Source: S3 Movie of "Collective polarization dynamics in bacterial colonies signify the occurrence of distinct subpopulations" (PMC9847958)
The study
The authors film colonies of the bacterium Neisseria gonorrhoeae, which gather into surface-attached spheres by means of type 4 pili, and measure the membrane potential of the cells inside during the first hours of colony development.

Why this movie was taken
It shows several colonies of different initial sizes in one field of view, so that they can be compared over the same period. The single grey channel is most likely TMRM, a cationic dye that enters cells according to their membrane potential; brighter means more polarized (more negative inside), dimmer means less polarized. The channel is not named in the caption. The colonies are probably in a flow chamber with continuous fresh medium and dye at 37 °C, untreated; strain and culture type are not stated for this movie. The study's usual imaging is spinning-disk confocal, with a slice near the colony equator. One panel, one frame every 5 min, clock from 0 to 150 min. Scale bar 25 µm.

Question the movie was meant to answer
How does the membrane potential signal within colonies change over time, if at all, and does this depend on colony size?

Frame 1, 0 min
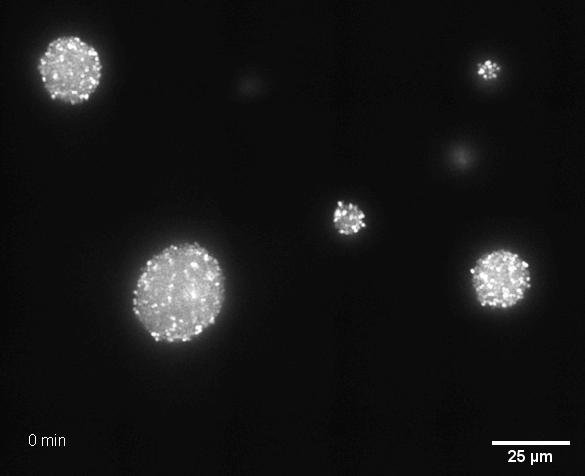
Each sphere is a microcolony of *Neisseria gonorrhoeae*, roughly micrometre-sized cocci that pull themselves together with type 4 pili, which extend, bind neighbouring cells' pili and retract. From other work, the strength of this attraction decides whether colonies behave like liquids or solids, and wild-type cells gather and fuse into spheres (PMC11813099). Each cell's respiratory chain pumps protons outward, keeping the cytoplasm negative, so a cation such as TMRM (the probable dye here) collects more strongly in more polarized cells. Packed cells also consume oxygen and nutrients faster than diffusion may replace them deep inside, so a larger colony could give its central cells a different environment. The movie asks whether potential changes as colonies grow, and whether size matters.

At the start, five in-focus colonies span about 8 to 30 µm in diameter, and all hold dye, so their cells are probably polarized. Individual cells differ: scattered bright ones, presumably more polarized, stand out from a dimmer majority, and in the largest colony they are about three times denser near the rim than inside. Its interior is otherwise fairly even apart from a faint, diffuse brighter patch about 4 µm off centre, with no core or shell. The smallest colonies look mostly like clusters of bright cells, though with so few cells this is a weak comparison. Two blurred patches are probably colonies out of focus.

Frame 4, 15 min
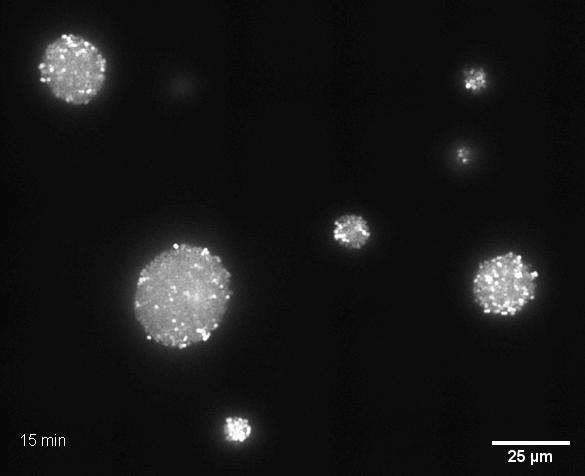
The cells keep growing and dividing while still polarized: over 15 min the colonies widen by roughly 4–9%, consistent with proliferation. All colonies keep their dye, yet the ordinary cells of every colony dim by about 8–11%, at the rim as well as inside. A change shared by large and small colonies cannot come from conditions deep inside one of them; bleaching, loss of dye or a general drop in potential could each explain it. In the largest colony the population also becomes more uniform, as bright cells inside fall to about half their density while most at the rim persist. Interior cells may be converging on a common potential, though cell movement through the optical slice could contribute. The faint off-centre patch has not strengthened.

Small colonies shift by several micrometres while the largest stays put, probably through pilus pulling on the glass or flow. Between 5 and 10 min a cluster of brightly labelled cells appears below the largest colony; it must have arrived, since growth is too slow to build it. One blurred patch now resolves into cells, confirming a colony.

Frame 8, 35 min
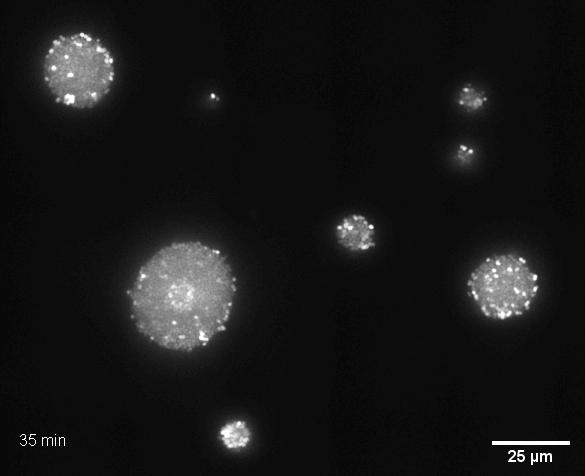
The largest colony now develops spatial order in its polarization: cells at its centre take up more dye, probably because they hyperpolarize together. Bright cells gather at the centre at 30 min and by 35 min form a ring about 6 µm across, some 25% brighter than the cells outside, around a slightly dimmer middle. In a slice through a sphere this implies a shell of polarized cells. Chance gathering of bright cells is unlikely to make such a concentric pattern so quickly. More likely, cells respond to a radial gradient, perhaps of oxygen, whose lowest value lies at the centre. The dimmer middle suggests the innermost cells have already fallen back, but one frame cannot prove this. The ring is centred within about 1 µm of the colony's centre, not on the earlier off-centre patch, so the patch was probably unrelated.

The central rise stands out against a general decline: ordinary cells in the outer layer have lost about a quarter of their signal since the start, in smaller colonies too. The larger colonies widen by a further 6–8%. Scattered bright cells thin out inside the largest and second colonies, less clearly in the third, while rims retain many. No smaller colony shows a ring, consistent with a size threshold, though only one colony is this large.

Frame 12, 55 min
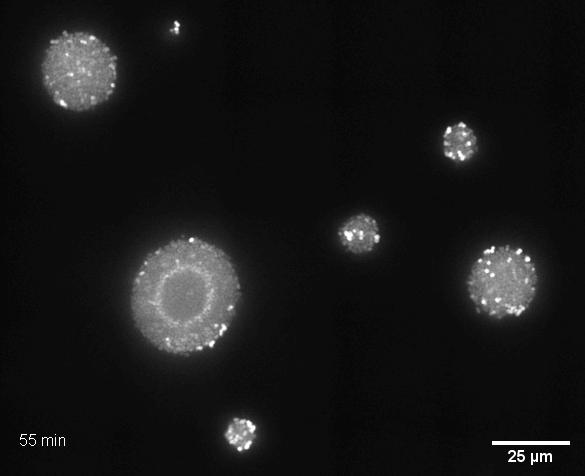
A wave of transient hyperpolarization is now travelling outward through the largest colony. The brighter shell nearly triples in diameter, from about 6 to 17–18 µm, while the whole colony widens only about 6%, so growth cannot simply be carrying the same bright cells outward. Instead, cells farther out probably hyperpolarize in turn as those behind fall back. The core left inside drops from the brightest part of the colony to about 7% dimmer than the tissue just outside the shell, strengthening the suggestion that central cells depolarize after their peak; they still hold dye, so some potential probably remains. The front slows as it goes, from nearly 0.4 to a little over 0.2 µm per minute. A threshold set by diffusion and consumption, perhaps of oxygen, would do this, emerging fast at the centre and slowing outward. In gonococci, oxygen depletion lowers the pH difference across the membrane, and the electrical potential rises when that difference falls (PMC3691265), so a rise before the fall could be compensation, though this is a guess. Cell-to-cell signalling remains possible.

The colonies of about 22–25 µm show no shell, still consistent with size dependence.

Two small colonies fuse between 45 and 50 min; their elongated product is nearly round by 55 min, the droplet-like behaviour expected from pilus retraction.

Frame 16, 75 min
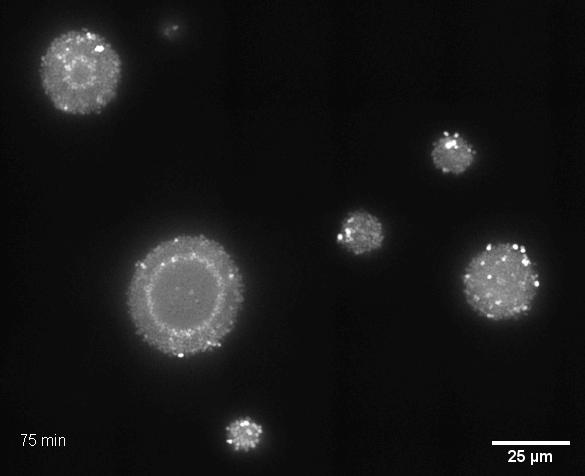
The transient hyperpolarization now starts in a second colony, so it is not a peculiarity of the largest one. In the next-largest colony, about 26 µm across, central cells brighten together at 65 min and form a ring roughly 8 µm wide by 75 min, repeating the first colony's sequence about 35 min later. The slightly smaller colony, now about 24 µm, shows no clear shell, so larger colonies respond earlier.

A fixed diameter cannot be the whole trigger, however: the largest colony had no shell at 30 µm at the start. That refines my size-threshold reading; rising consumption per cell, a falling supply in the chamber or time for gradients to develop probably matters too.

In the largest colony the shell widens from about 17–18 to 24 µm while the colony grows only about 6%, so the front still advances but has slowed to about 0.15 µm per minute. The cells it has passed do not regain their brightness and stay about 5% dimmer than those just outside the shell, arguing for a lasting though modest relative depolarization; the continuing dimming of all colonies cannot be counted as part of it. Small colonies lose many of their bright cells but form no shell.

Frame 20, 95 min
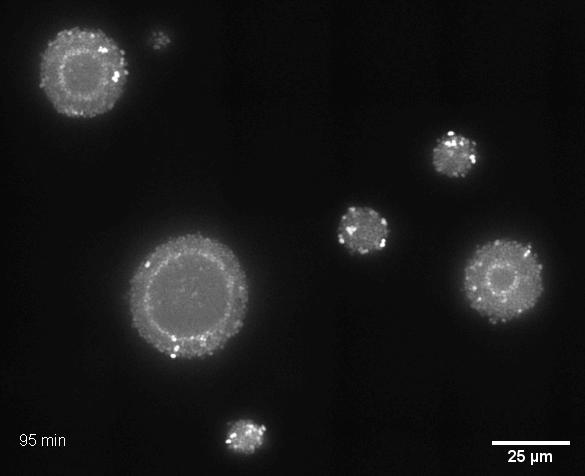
The third-largest colony now begins the same transient hyperpolarization. At about 25 µm across, its central cells brighten at 80 min and form a ring roughly 9 µm wide around a dimmer core by 95 min. Onset thus follows size order, from about 30 min to 65 to 80 min. The second and third colonies start at nearly the same diameter, yet the largest was already about 33 µm at its onset, so size probably acts together with time, rising consumption per cell or falling supply.

In the second colony the shell widens from about 8 to 15 µm, near 0.16 µm per minute and slowing, as the first did. In the largest it gains about 4 µm in diameter, so its front has slowed to about 0.1 µm per minute, roughly 6 µm below the surface. Fronts that slow from the moment they leave the centre suit a diffusion–consumption threshold better than a constant-speed cell-to-cell relay, though neither is proven.

Colonies of about 12–16 µm still form no shell. Very bright cells reappear at the rims of two of them, so the earlier loss was not lasting.

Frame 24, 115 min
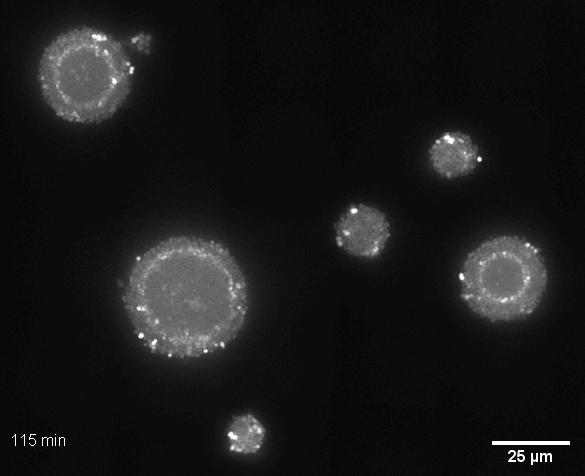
The hyperpolarization wave keeps moving outward in all three larger colonies and slows as its shell nears the surface. In the third colony the shell widens from about 9 to 15 µm, roughly 0.13 µm per minute in radius. In the second it widens from about 15 to 19 µm, near 0.12, and in the largest by only 1–2 µm, near 0.04. The largest colony itself gains only about 1% in diameter, while the third gains 7%, so its front nearly stops when its surface does. The second colony repeats the largest one's deceleration, which strengthens the diffusion–consumption reading: probably a supply gradient approaching balance, leaving a better-fed outer layer about 5–6.5 µm thick.

Cells along the fronts respond unevenly: the third colony's shell now includes single, very bright cells, and the largest colony's shell has become broader and patchier. Its core carries faint brighter cells and is no longer dimmer than the tissue outside the shell, so depolarization there may be neither uniform nor strictly permanent; the outer layer has also kept dimming.

Colonies of about 12–17 µm still form no shell. A tiny cluster has reached the second colony's rim, perhaps drawn in by pili, but has not merged.

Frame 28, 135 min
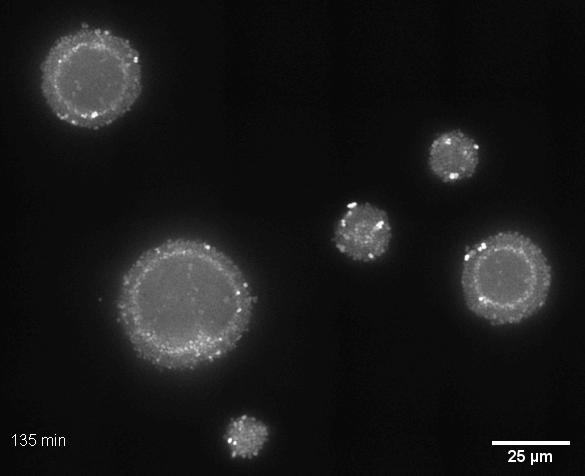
A fourth, much smaller colony now starts the transient hyperpolarization. At nearly 18 µm across, its central cells brighten together at 120–125 min, and by 135 min the peak has moved off the centre into a faint ring about 5 µm wide around a slightly dimmer middle. Onset at this size, after 25–26 µm colonies responded earlier, strengthens the view that the critical size falls with time, perhaps as consumption per cell rises or supply to the whole field declines.

In the largest colony the shell gains roughly 3 µm in diameter, about as much as the colony itself, which has resumed widening. Its front therefore stays about 5 µm below the surface, as expected if diffusion sets the depth of the supplied layer. The second and third colonies' shells reach about 22 and 18 µm, still gaining on their surfaces at just under 0.1 µm per minute. The largest shell is broader on one side, so local supply may be uneven; faint brighter cells remain scattered through its core.

The tiny cluster fuses with the second colony by 120 min without visibly disrupting the shell.

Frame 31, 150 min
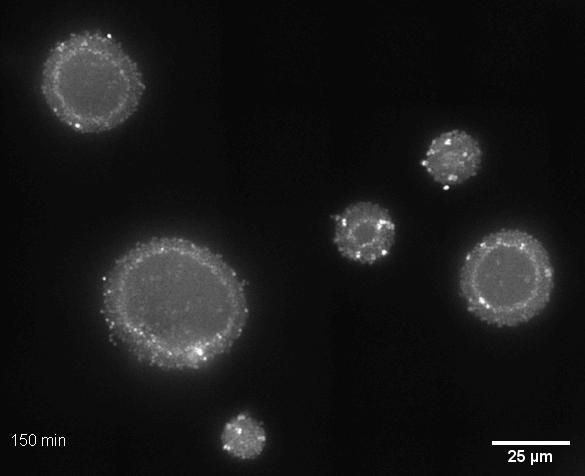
The fourth colony completes the early sequence of the transient: its central cells peaked around 125–130 min, and by 150 min they form a clear ring about 8 µm wide around a dimmer core, in a colony only about 19–20 µm across. The fifth colony, about 17–18 µm, now follows: its centre brightens from 140–145 min to about 30% above its outer layer at 150 min, with no ring yet. The smallest, about 14 µm, still shows no shell.

In the third colony the front advances steadily at nearly 0.1 µm per minute, its shell widening from about 18 to 21 µm, while the second colony's shell almost stops. The largest colony's shell follows its outline as the colony becomes oval, perhaps from pilus pulling or flow. All three shells now lie about 5 µm below the surface in colonies about 31 to 45 µm across. A depth that ignores colony size fits a front set by distance from the medium. In the largest colony cells respond most strongly on one flank, so the shell is locally uneven.

Overall, potential changes as a centre-first, outward-moving hyperpolarization after which cells fall back, probably to a somewhat lower polarization relative to outer cells, with larger colonies starting earlier. A falling supply such as oxygen is a plausible trigger, but this movie does not measure it.

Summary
*Neisseria gonorrhoeae* cells held together by pili grow and divide in spherical colonies while respiration keeps their membranes polarized. At 0 min every colony holds dye, with scattered brighter cells but no concentric order. The largest colony's central cells then hyperpolarize together at 30 min. By 35 min they form a shell around a dimmer core, and this shell moves outward faster than growth could carry it. Cells probably hyperpolarize in turn and then fall back. Similar transients begin in the second colony at 65 min, the third at 80 min, the fourth at 120–125 min and the fifth at 140–145 min. Shells are about 30% brighter than the cells just outside. In the largest colony the front moves at nearly 0.4 µm per minute at first and slows continuously; by 150 min the three larger shells all lie about 5 µm below the surface. This suits a supply gradient, perhaps of oxygen, set by diffusion and consumption, though neither was measured. Meanwhile the ordinary cells of all colonies dim, in the larger ones by about half, including outer layers, so absolute brightness cannot be read as potential. Two small colonies also fuse at 45–50 min.

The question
Yes, the signal changes: a hyperpolarization starts at the centre and travels outward (35, 75 and 115 min in the largest colony). Behind it the core falls roughly 15% relative to the outer layer, compared with just before the wave, in each of the three larger colonies. It is clearly dimmer than the tissue just outside the shell only for part of the time. The response depends on size, because onset follows size order and the 14 µm colony shows no shell by 150 min. Size is not the only factor: the largest colony had no shell at 30 µm at 0 min, whereas the fourth began at about 18 µm. The movie answers clearly for the pattern and order of onset, but only partly for the size rule and for lasting depolarization, with one field and few colonies. The dye is presumed and uncalibrated, and the cause is untested.

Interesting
1. Onset size falls with time, from roughly 33 µm at 30 min to about 18 µm at 120–125 min and 17 µm at 140–145 min. Consumption per cell may rise, supply to the whole field may fall, or cells may need time to adapt. The trend is fairly clear, the cause uncertain. Test it by following many colonies with an oxygen sensor while changing oxygen supply.

2. Larger colonies grow proportionally less. From their diameters between 50 and 150 min, volume rises about 2-fold in the largest colony, 2.4- and 2.6-fold in the second and third (the second also absorbs a tiny cluster), and 3.3- to 3.5-fold in the fifth and fourth. Cells at the centre of gonococcal colonies are reported to be growth-arrested (PMC11813099), so interior cells may divide slowly here too. Confidence is low to moderate: slices may miss the equator, and the smallest colony, at 2.7-fold, does not fit. Test with 3D volumes and a growth reporter at single-cell resolution.

3. Bright cells inside the three larger colonies fall to about half their density or less before the shell arrives, while those at the rims are largely kept. They may be a distinct physiological state, or damaged cells binding dye. Confidence in the pattern is moderate, in its meaning low. Test with single-cell tracking, a viability stain and a second potential dye.

